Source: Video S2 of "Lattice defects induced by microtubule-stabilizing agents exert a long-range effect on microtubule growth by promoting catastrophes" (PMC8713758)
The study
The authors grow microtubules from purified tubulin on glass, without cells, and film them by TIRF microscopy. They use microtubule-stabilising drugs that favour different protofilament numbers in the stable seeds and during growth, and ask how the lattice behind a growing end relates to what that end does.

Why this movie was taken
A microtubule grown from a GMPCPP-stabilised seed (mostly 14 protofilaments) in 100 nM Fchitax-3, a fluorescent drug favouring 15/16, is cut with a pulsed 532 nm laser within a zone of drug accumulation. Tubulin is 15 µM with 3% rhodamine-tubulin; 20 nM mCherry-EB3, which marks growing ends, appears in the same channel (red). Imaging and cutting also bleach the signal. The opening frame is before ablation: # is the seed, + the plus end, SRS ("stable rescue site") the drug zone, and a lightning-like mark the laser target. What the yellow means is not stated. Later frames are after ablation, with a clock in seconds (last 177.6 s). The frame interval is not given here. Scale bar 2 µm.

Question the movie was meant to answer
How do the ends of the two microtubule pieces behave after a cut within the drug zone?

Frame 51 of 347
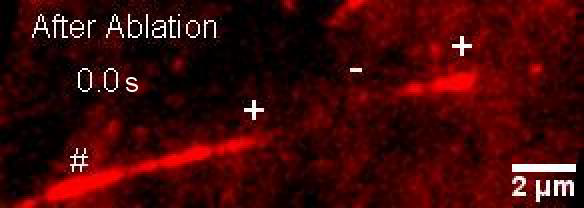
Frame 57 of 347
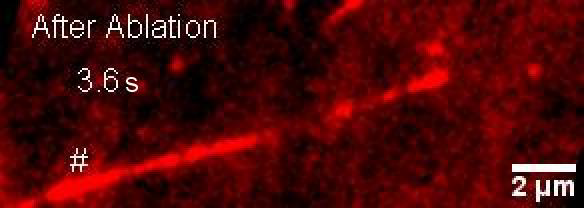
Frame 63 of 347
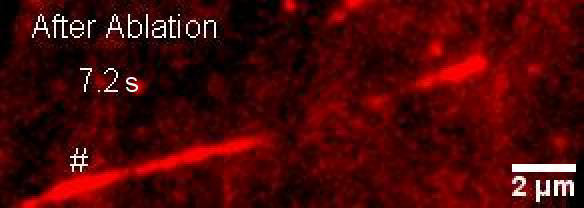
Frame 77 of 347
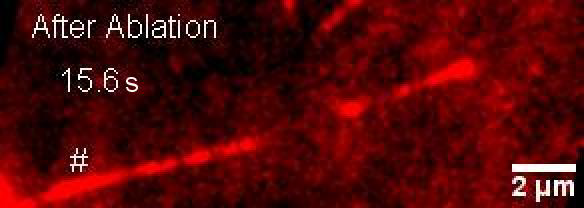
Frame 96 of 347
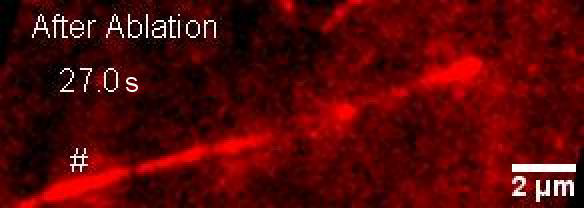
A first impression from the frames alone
Two plus ends in the same solution behave differently: the one regrowing from the drug zone fails three times while the distal one grows without a visible catastrophe. Seen: an EB3-like spot appears at the cut end at about 46, 87 and 130 s. Each time it is lost after roughly 16 to 29 s, and the end returns to nearly the same place. The freed piece's plus end keeps a bright tip until it leaves view at about 148 to 155 s. Known: rescue sites promote restarts, and lattice defects or protofilament mismatch can destabilise the end ahead of them. Inference: the drug zone may both stop shrinkage and template a poor end, perhaps one with missing protofilaments or a mixed protofilament number, so that rescue and repeated early catastrophe share a cause. Laser damage at the cut is a real alternative, and this is one microtubule.

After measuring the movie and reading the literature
Regrown microtubule end fails repeatedly; authors already report it
In one microtubule cut inside a drug-rich patch, the end regrowing near the cut was lost three times out of three while the far end of the freed piece kept growing for the 90 seconds it could be followed, and the authors already plot and explain this.

When this microtubule is cut inside its drug-rich patch, two plus ends share one solution. The reader says the end regrowing from the patch fails three times while the distal end keeps growing. That is what the pixels show, in one filament. The contrast is weak as statistics: 3 losses in about 73 s of seed-side growth against 0 in about 90 s of distal growth, p = 0.09 under equal rates.

Bright triangles appear beyond the seed-side end from about 46, 86 and 130 s and are lost at 78, 104 and 160 s. They start at one place within about 0.2 um. The front gains 0.4-0.6 um. Five control stretches of the filament do not switch. A partial setback at 63 s is what the reader took as the end of bout one. After the third loss the retained lattice ends about 0.5 um further out, so the last return is not exact.

The distal end grows at about 2.7 um/min. Its step back at 78 s is a slide of the whole freed piece, and beyond 124 s it is too near the frame edge to score.

The likeliest cause is a remnant of the patch on the seed-side piece, which rescues the end and makes its next growth prone to fail. The restart lies at the margin of the patch mapped before the cut, and both further examples in Fig S10A show seed-side failures. Laser damage alone fits poorly, because in the matching-drug example the same cut gives steady growth. Collision with a bright clump is disfavoured for two losses, which show a gap in 10 of 10 and 6 of 8 frames beforehand, but not for the third, with 0 of 9. The other movies cannot test the effect, since neither cuts within a drug patch; where the distal piece keeps its patch, it fails. The state of the tip, with missing or mixed protofilaments, is untested.

The source paper says all this. Its text describes frequent catastrophes of the end growing from the preserved patch. Figure 5A plots this filament with three asterisks on the seed-side piece and 'semi-processive growth' on the other, and the movie legend names the loss at 103.8 s. What remains is bout durations for one filament. Scored low: real, but already reported and explained.

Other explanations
1) Laser damage as main cause, about 10%. FOR: laser-cut end, idle for about 46 s first. AGAINST: matching-condition example cut by the same laser grows steadily; uncut sites behave alike. 2) Contact with the bright clump, about 10% as general cause, about 50% for bout 3. FOR: before the 160 s loss 0 of 9 frames have a clear gap between spot and clump, so contact cannot be excluded. AGAINST: a gap is present in 10 of 10 frames before the 78 s loss and 6 of 8 before the 104 s loss. So collision is disfavoured for 2 of 3 losses only. 3) Chance in one filament: p = 0.09 under equal rates, not excluded by this movie, disfavoured by the paper's further examples. 4) The slide of the freed piece at 78 s coincides with loss 1: a mechanical link is possible for that loss, and untested. 5) Focus, drift, bleaching or compression: control stretches do not switch, seed side shifts 0-2 px, under 3%. 6) EB3 flicker without length change: disfavoured by the steady front advance.

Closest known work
Nearest, opened: PMC8713758, the source: same filament, same contrast, same proposed cause; what is left is only per-bout durations and edge advance for one filament. PMC3260198 (opened in passages): GMPCPP-containing islands cause rescue at fixed sites; same in restart at an island, differs in no cut and no drug, and the passages read do not report raised catastrophe after regrowth. PMC6035287 (opened in passages): only CLASP at rescue sites in what I read. PMC3921467 (abstract only): seeds with extra A-lattice seams raise catastrophe frequency; a different lattice defect. PMC7280784 (abstract only): lattice repair and CLASP. The paper's ref 24 on rescue sites was not found by search.

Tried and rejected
Distal catastrophe at 78 s: rejected, the whole freed piece slides. Focus or stage jump at 78 s: rejected, static objects move 0.3 px or less from 60 to 90 s and sharpness is steady. Collision: not rejected for bout 3, disfavoured for bouts 1-2; my earlier statement that a 0.5 um gap was plain rested on the kymograph by eye. The gap test also finds no dip in 10 of 34 frames when no bout is running (106-126 s), so it is noisy. Position agreement of 0.03 um: withdrawn, finer than the compressed video supports. S1 as a laser-only control: invalid, the cut end shrinks to the seed. Right-edge tracking was capped at 8.48 um in OFF periods and late in bouts, so the late-bout edge fits in a check are unreliable.

